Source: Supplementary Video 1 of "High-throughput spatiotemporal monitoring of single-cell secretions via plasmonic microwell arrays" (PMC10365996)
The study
The authors place single cells in open microwells on a gold film pierced with nanoholes. Secreted protein that binds the coated surface changes the transmitted light, so a camera can follow secretion without labels while also imaging the cell.

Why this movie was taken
It is the optical recording of one untreated mouse hybridoma cell (anti-CD45.1, an antibody-producing line), one of three representative cells; secretion itself is mapped in a separate movie. There is no fluorescent marker. The image is grey-scale transmitted near-infrared light through the gold film, whose surface carries protein A/G to capture IgG. Single panel: one round PDMS microwell (200 µm across in the standard design) with one cell inside. The yellow line is the cell boundary drawn by the machine-learning tracking software; it is not a stain. Frames are 10 min apart, and the printed clock runs from 0 to 610 min. No scale bar.

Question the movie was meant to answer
Does the cell's position, shape or appearance change over hours of imaging, and if so when and how?

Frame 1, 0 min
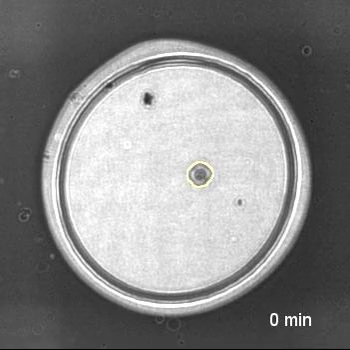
A single hybridoma cell, a B cell fused to a myeloma partner, sits alone on the floor of its microwell, joining a plasma-cell-like secretory programme to unlimited growth. In such cells, antibody heavy and light chains are folded and assembled in an extensive rough endoplasmic reticulum, glycosylated in the Golgi and released continuously by constitutive exocytosis rather than in stored bursts. Here, released anti-CD45.1 should diffuse to the gold floor and bind protein A/G by its Fc region; that readout is mapped elsewhere, so this movie asks whether the cell itself stays put, holds its shape or divides during ten hours of secretion.

At the start the cell is compact and nearly round, with no spread lamella or elongated tail, as expected of a lymphoid line that grows in suspension and adheres weakly. It lies slightly off the well's centre, and if the well is the standard 200 µm it measures very roughly 20 µm across, large enough for a growing hybridoma. Its dark interior within a paler rim comes from refraction and scattering, probably by the nucleus and dense cytoplasm, though the two cannot be separated here. An intact, unblebbed outline suggests a viable cell, but one frame cannot prove viability or show its cell-cycle stage. The smaller dark specks elsewhere are probably debris.

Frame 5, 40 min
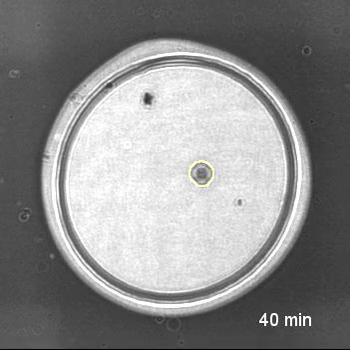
The hybridoma cell stays essentially in place and keeps its rounded form through the first 40 minutes, with no spreading, directed crawling, blebbing or division. Its centre shifts by only a micron or two, if the well is 200 µm wide, and wavers rather than heading steadily one way, so this is no more than passive jostling or slight cortical movement. A small bright particle drifts across the well to the wall over the same period while the cell does not follow, which suggests that the cell sits on the floor and is probably held there by weak, nonspecific contact.

The small changes in the balance of dark interior and paler rim probably reflect slight rotation, internal rearrangement or focus, and are too slight to mark a cell-cycle step. A steady round outline is compatible with ongoing antibody secretion, since constitutive exocytosis needs no visible change of shape, but this movie cannot show that release.

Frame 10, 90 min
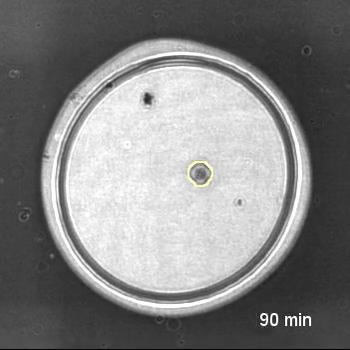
The hybridoma cell remains a single, non-migrating cell through 90 minutes and loses its round shape only briefly. Its centre ends only about a micron from where it was at 40 minutes (if the well is 200 µm wide), while the specks on the floor stay fixed. A displacement that small fits passive settling or slight cortical activity and gives no sign of crawling, since the cell forms no lasting leading edge or trailing tail.

At 80 minutes the cell body is about 2 µm longer than it is wide and tapers slightly at one end, and by 90 minutes it is round again. The dark body changes along with the traced line, so a passing cortical contraction or a slight tilt is more likely than tracking error alone. No cleavage furrow or second cell appears, so the cell has not divided. Hybridomas in culture typically take most of a day to double, so this is unsurprising, but an already round cell could enter early mitosis without an obvious shape change here. The absence of blebbing or shrinkage argues against overt apoptosis so far.

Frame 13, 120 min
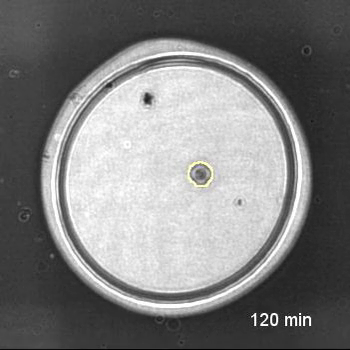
The hybridoma cell does not visibly change between 90 and 120 minutes: it stays single, rounded and within about a micron of its earlier position, with no furrow, blebs or protrusions. The slight shifts in its dark interior and traced edge are no larger than the variation between neighbouring frames, so they mark no cell-cycle step.

This stillness is itself informative. A free sphere of this size should wander several microns or more by Brownian motion in half an hour, even slowed by a nearby floor, and gravity would not stop that sideways drift. Weak adhesion is therefore the likelier anchor. One guess is that protein A/G on the gold holds IgG at the cell surface: IgG-secreting mouse hybridomas made with the Sp2/0 fusion partner do carry some surface IgG (PMC4552657), though nonspecific sticking would look the same. A fixed cell would also keep releasing antibody from one place, but secretion is not visible here.

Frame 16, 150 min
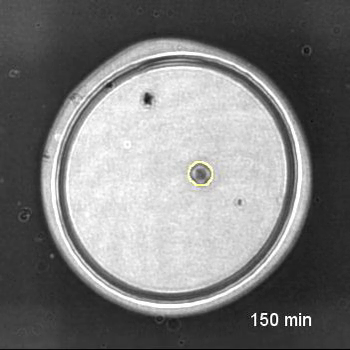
The hybridoma cell does not visibly change between 120 and 150 minutes. It stays single and compact, within about a micron of its earlier place, and its slightly shifting interior texture and traced edge vary no more than between neighbouring frames.

The longer record now says something about its cell-cycle state. Mitosis in cultured mammalian cells usually takes about an hour, so a cell that has been round for 150 minutes without forming a furrow is probably not round because it is dividing. Roundness is more likely its ordinary interphase shape, set by cortical actomyosin tension and weak adhesion, although a stalled mitosis cannot be excluded without a DNA or spindle marker. The continued lack of wandering also strengthens the case for weak attachment to the floor. A stable outline, without swelling, shrinkage or blebs, gives no sign of cell death, but cannot by itself show that the cell is metabolically active or secreting.

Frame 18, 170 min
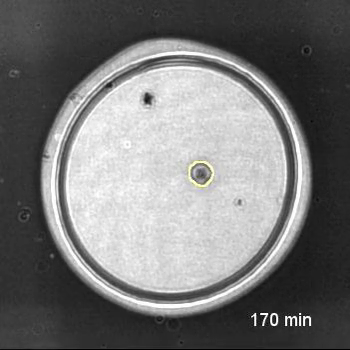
The hybridoma cell stays anchored, single and rounded between 150 and 170 minutes, with no directed movement, furrow or blebs. The one small difference is at the edge facing away from the well's dark debris clump, which was flat at 150 minutes and is slightly tapered at 160 and 170. The shift is only about a micron, if the well is 200 µm wide. A minor change in cortical tension could cause it, but so could the tracker redrawing a faint boundary, so I would not call it a protrusion.

The steady size gives no sign of marked osmotic swelling or shrinkage. If this cell doubles its volume in roughly 20 hours, as many hybridomas do, 170 minutes would add only about 10% in volume. That is about 3% in diameter, or roughly half a micron, close to the smallest change the frames can show. The cell's diameter has not risen by that much since the start, which leans against growth at that rate, but three hours are too few to rule it out.

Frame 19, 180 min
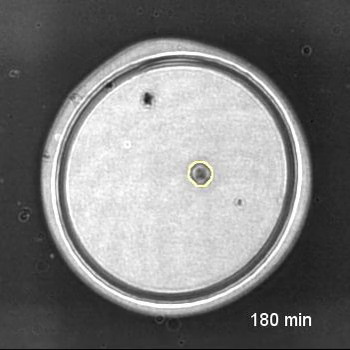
The hybridoma cell does not visibly change between 170 and 180 minutes. It remains single, rounded and within about a micron of its earlier place (if the well is 200 µm wide), with no furrow, bleb or leading edge. The edge facing away from the debris clump, slightly tapered at 160 and 170 minutes, is flat again. A crawling or spreading cell would be expected to extend or hold such an edge, so the reversal weakens any idea of a nascent protrusion. It leaves a brief cortical fluctuation or, more simply, variation in the traced boundary.

At three hours the cell therefore still looks like an attached, unpolarized interphase cell whose cortex keeps it round. Its dark interior stays a single central mass, its shading shifting no more than before, which gives no hint of dividing or fragmenting contents, although nuclear state cannot be read without a DNA marker.

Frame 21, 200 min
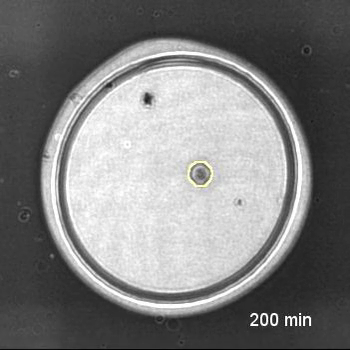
The hybridoma cell does not visibly change between 180 and 200 minutes. It stays single, rounded and in place relative to the fixed specks, with no furrow, blebs or leading edge. Its dark core looks slightly paler at 200 minutes, close to the palest earlier frames, so slight rotation, organelle movement or focus would explain it, and I read no cell-cycle step or loss of contents into it.

The steady position matters for how secretion spreads. An IgG diffusing freely in medium at roughly 40 µm² per second would cover 100 µm in about a minute, well within one 10-minute interval, so molecules that escape capture could leave the cell's neighbourhood between frames, while those captured early bind protein A/G near the cell. The study's companion secretion map, recorded with the same cell position and clock, fits early capture: by 200 minutes the bound protein forms a halo reaching only some 15 to 20 µm beyond the cell's edge (if the well is 200 µm wide). A stationary cell keeps that halo centred on one spot.

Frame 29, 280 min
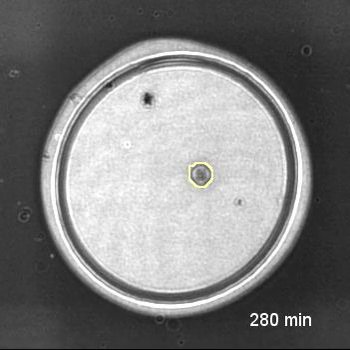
The hybridoma cell keeps its place and shape between 200 and 280 minutes. It remains single, rounded and within about a micron of its position relative to the fixed specks (if the well is 200 µm wide), which again favours weak attachment over free resting. The traced boundary gains a small corner toward the dark debris clump at 280 minutes, but the cell body beneath stays round, so this is probably tracking error rather than a bleb or protrusion. The dark core has become slightly paler over these 80 minutes while the cell's rim has not. The small fixed speck fades by a similar amount, so a slow focus change is the likeliest cause, and organelle rearrangement cannot be separated from it.

The absence of division says little about whether the cell is cycling. In an unsynchronized culture doubling every 20 hours or so, only about one cell in six would be expected to divide within 280 minutes. The persistent smooth outline gives no sign of apoptosis and is compatible with continued secretion, though neither metabolic activity nor antibody release is measured here.

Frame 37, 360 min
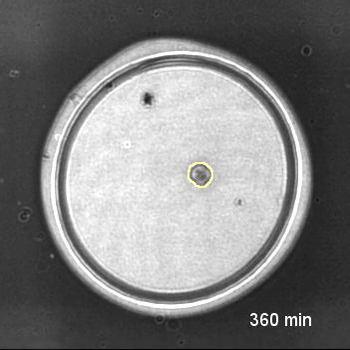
The hybridoma cell does not visibly change between 280 and 360 minutes. It remains single, rounded and within about a micron of its earlier place (if the well is 200 µm wide), with no furrow, blebs or leading edge. The small corner toward the debris clump at 280 minutes fades and then returns at 320, each time in the traced line only, over a body that stays round. That pattern fits the tracker catching on faint background rather than a protrusion. The interior looks patchier at 360 minutes, but its texture fluctuates between neighbouring frames, so organelle movement, slight rotation or focus could explain it.

Six hours without spreading says something about the attachment. Adherent cells such as fibroblasts usually flatten within an hour or so on a surface that engages their integrins, as actin pushes out lamellae. This cell is held yet stays round, so its contact is probably weak or passive, with cortical tension outweighing adhesion. Such a hold could still come from protein A/G binding surface IgG or from nonspecific sticking, and the movie cannot separate them.

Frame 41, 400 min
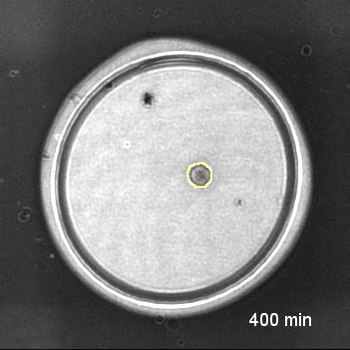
The hybridoma cell does not visibly change in any lasting way between 360 and 400 minutes. It stays single, round and within about a micron of its place beside the fixed specks (if the well is 200 µm wide), with no furrow, blebs or leading edge. At 390 minutes its body is slightly oval, by about 2 µm, and it is round again at 400. The patchy interior at 360 minutes looks somewhat more even by 400, so the patchiness did not build towards condensed or fragmented contents. Organelle movement, slight rotation or focus remains the simplest explanation.

The cell also keeps a distinct edge and a body darker than the floor. In transmitted light that contrast comes largely from cytoplasm being denser than the medium. A cell whose membrane had ruptured would be expected to swell or leak protein and fade throughout. Here only the core has paled, slowly and alongside the fixed speck since about 200 minutes, while the rim and diameter hold, which looks more like focus than leakage. This is indirect evidence that the membrane still holds its contents, as continued antibody synthesis would require, but it does not by itself show active metabolism or secretion.

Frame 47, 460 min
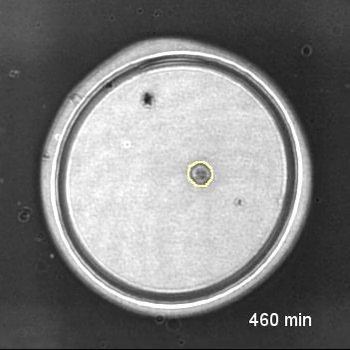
The hybridoma cell leans slightly to one side and comes back between 400 and 460 minutes, but does not change in a lasting way. From 420 to 450 minutes its body lies up to about a micron toward the well's centre (if the well is 200 µm wide), and the traced line draws out to a small point on that flank. By 460 both have largely returned, with no furrow, bleb or leading edge, so this is a passing cortical or tilting movement, or partly tracking error, and the weak hold on the floor persists. The interior shows a dark, uneven centre at 460 minutes but is no darker than at 400, so nothing suggests chromatin condensation.

With a 20-hour doubling time, about three in ten unsynchronized cells would have divided by now, so this cell's failure to divide remains unremarkable. A cell growing at that rate would have gained about 30% in volume and 9% in diameter, or roughly 1.5 µm. This cell's dark body, about 17 µm across, has stayed within about 2% of its early diameter, so growth at that rate is not seen, although a change in the cell's height would be hidden.

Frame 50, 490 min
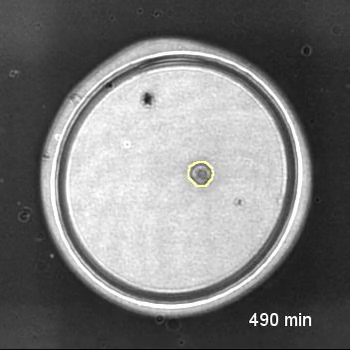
The hybridoma cell briefly loses its round shape between 460 and 490 minutes and then regains it. At 470 minutes its body is narrower and tapers toward one end, and at 480 it is an oval nearly 3 µm longer than it is wide, against about 1 µm usually, with its centre shifted by about 2 µm since 470 (if the well is 200 µm wide). By 490 it is round again and within a micron of its 460-minute position beside the fixed specks.

The dark body deforms along with the traced line over two frames, and this is the largest departure from roundness so far, so tracking error alone is unlikely. A brief cortical contraction, or a slight roll of a cell that is not quite spherical, is more probable. It is unlikely to be the start of division. In dividing mammalian cells, anaphase elongation normally leads to a furrow within roughly ten minutes, whereas this cell rounds up again with no furrow or second cell. Nor does it become a leading edge, since no lasting displacement follows. Such a reversible change would fit a cortex under tension restoring the round shape, but two frames cannot show active contractility.

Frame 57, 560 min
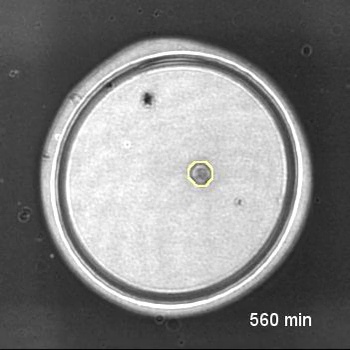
The hybridoma cell does not change in any lasting way between 490 and 560 minutes. It stays single, rounded and close to its place beside the fixed specks, so its weak hold persists. It turns mildly oval again at 510 minutes, and less clearly at 530, by roughly 2 µm (if the well is 200 µm wide) and along a different axis from the elongation at 480. It is round again by 540, and no furrow or second cell follows. Over 70 minutes, long enough for a typical mitosis to finish, this points to passing cortical fluctuation or slight rolling rather than a spindle elongating along one axis.

The interior shading still shifts between frames. That would fit organelles moving or the cell turning slightly, as expected of living cytoplasm, but a thick cell is also more sensitive to small focus changes than a flat speck. Apoptotic blebbing and shrinkage in lymphoid cells usually develop over tens of minutes and leave a shrunken or fragmented body, so none appears to have run its course here. The movie itself cannot show metabolism or release, but in the study's companion secretion map for this cell the captured halo is still denser at 560 minutes than at 400, as expected of a live secretor.

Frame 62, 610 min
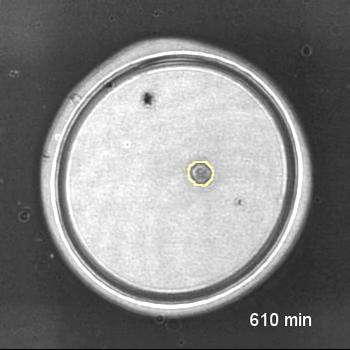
The hybridoma cell does not visibly change between 560 and 610 minutes. It stays single and round, within about a micron of its place beside the fixed specks (if the well is 200 µm wide), with no furrow, bleb or leading edge. Its core is no paler than at 560 but remains clearly paler and more mottled than at the start. The dark core had been gradually fading since about 200 minutes while the rim held, and the fixed speck faded too, so focus probably accounts for much of it.

The movie's answer is therefore that, over ten hours, this cell shows no lasting change in position or shape, probably because weak adhesion holds it while cortical tension keeps it round, with only brief oval deformations. With a 20-hour doubling time, about four in ten unsynchronized cells would have divided by now, so its failure to divide is unremarkable. Growth at that rate would have widened it by about 12%, yet its diameter is within 2% of its early value, which makes slow growth or arrest more likely, though changes in height are hidden. The study's companion map shows captured antibody still building up around this spot to the end, so the cell was secreting, and its stillness means changes in that map are hard to blame on movement.

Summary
A hybridoma cell joins a B cell's antibody programme to a myeloma cell's growth. In such cells, IgG is assembled in the rough ER, processed in the Golgi and released continuously by constitutive exocytosis. Released antibody should diffuse to the gold and bind protein A/G. This movie does not show that step, but the study's companion map, with the same cell position and clock, does: a halo of captured protein builds up around the cell to 610 min.

From 0 to 610 min the cell stays single, rounded and within about 1–2 µm of its starting place (if the well is 200 µm wide). A free sphere should wander farther, so weak attachment probably holds the cell while cortical tension keeps it from spreading. The roundness is interrupted only briefly. The body turns oval at 80 min and most clearly at 470–480, when it is nearly 3 µm longer than wide, and more weakly at 390 and 510–530, rounding up again each time. No furrow, sustained protrusion or blebbing appears, so division, crawling and overt apoptosis are not seen.

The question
The cell does not lastingly change position or gross shape over 610 min. The movie answers this clearly for this cell: at 0, 150, 200, 460 and 610 min it occupies the same place relative to the fixed specks and remains compact. Its diameter stays within about 2%. The oval episode at 470–480 min exceeds the usual variation but is gone by 490.

Appearance does change, slowly. The compact dark core holds until about 190 min, then pales gradually, losing roughly a quarter of its contrast by 560 and leaving a paler, mottled interior, while the rim does not fade. The nearby fixed speck fades by about a sixth over the movie, so focus drift probably accounts for much of this and an internal change is not shown. Cell-cycle stage remains unseen.

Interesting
The cell is held without spreading. I am fairly confident of attachment but unsure of its cause: protein A/G may bind IgG on the cell surface, which other IgG hybridomas do carry (PMC4552657), or the cell may stick nonspecifically. Saturating protein A/G with irrelevant IgG, or using a passivated floor, would show whether the cell then wanders.

The cell secretes for ten hours yet neither divides nor widens. The lack of division is unremarkable, since with a 20-hour doubling time about six in ten unsynchronized cells would also not divide. The constant diameter says more: growth at that rate should add about 12%, and the study's type II hybridoma cell widens by about 14% in 8 hours, partly as it elongates. Slow growth or arrest with continued secretion is therefore plausible, though a change in height would be hidden. Imaging many cells with a FUCCI cell-cycle reporter and a viability dye would test it.

The brief oval shapes lie along different axes and reverse within 10 to 20 minutes. Cortical contraction or slight rolling is plausible, with moderate confidence that the deformation is real. Faster imaging with and without a myosin inhibitor would separate the two. The paling core needs fixed-cell controls and z-stacks before it is read as biology.

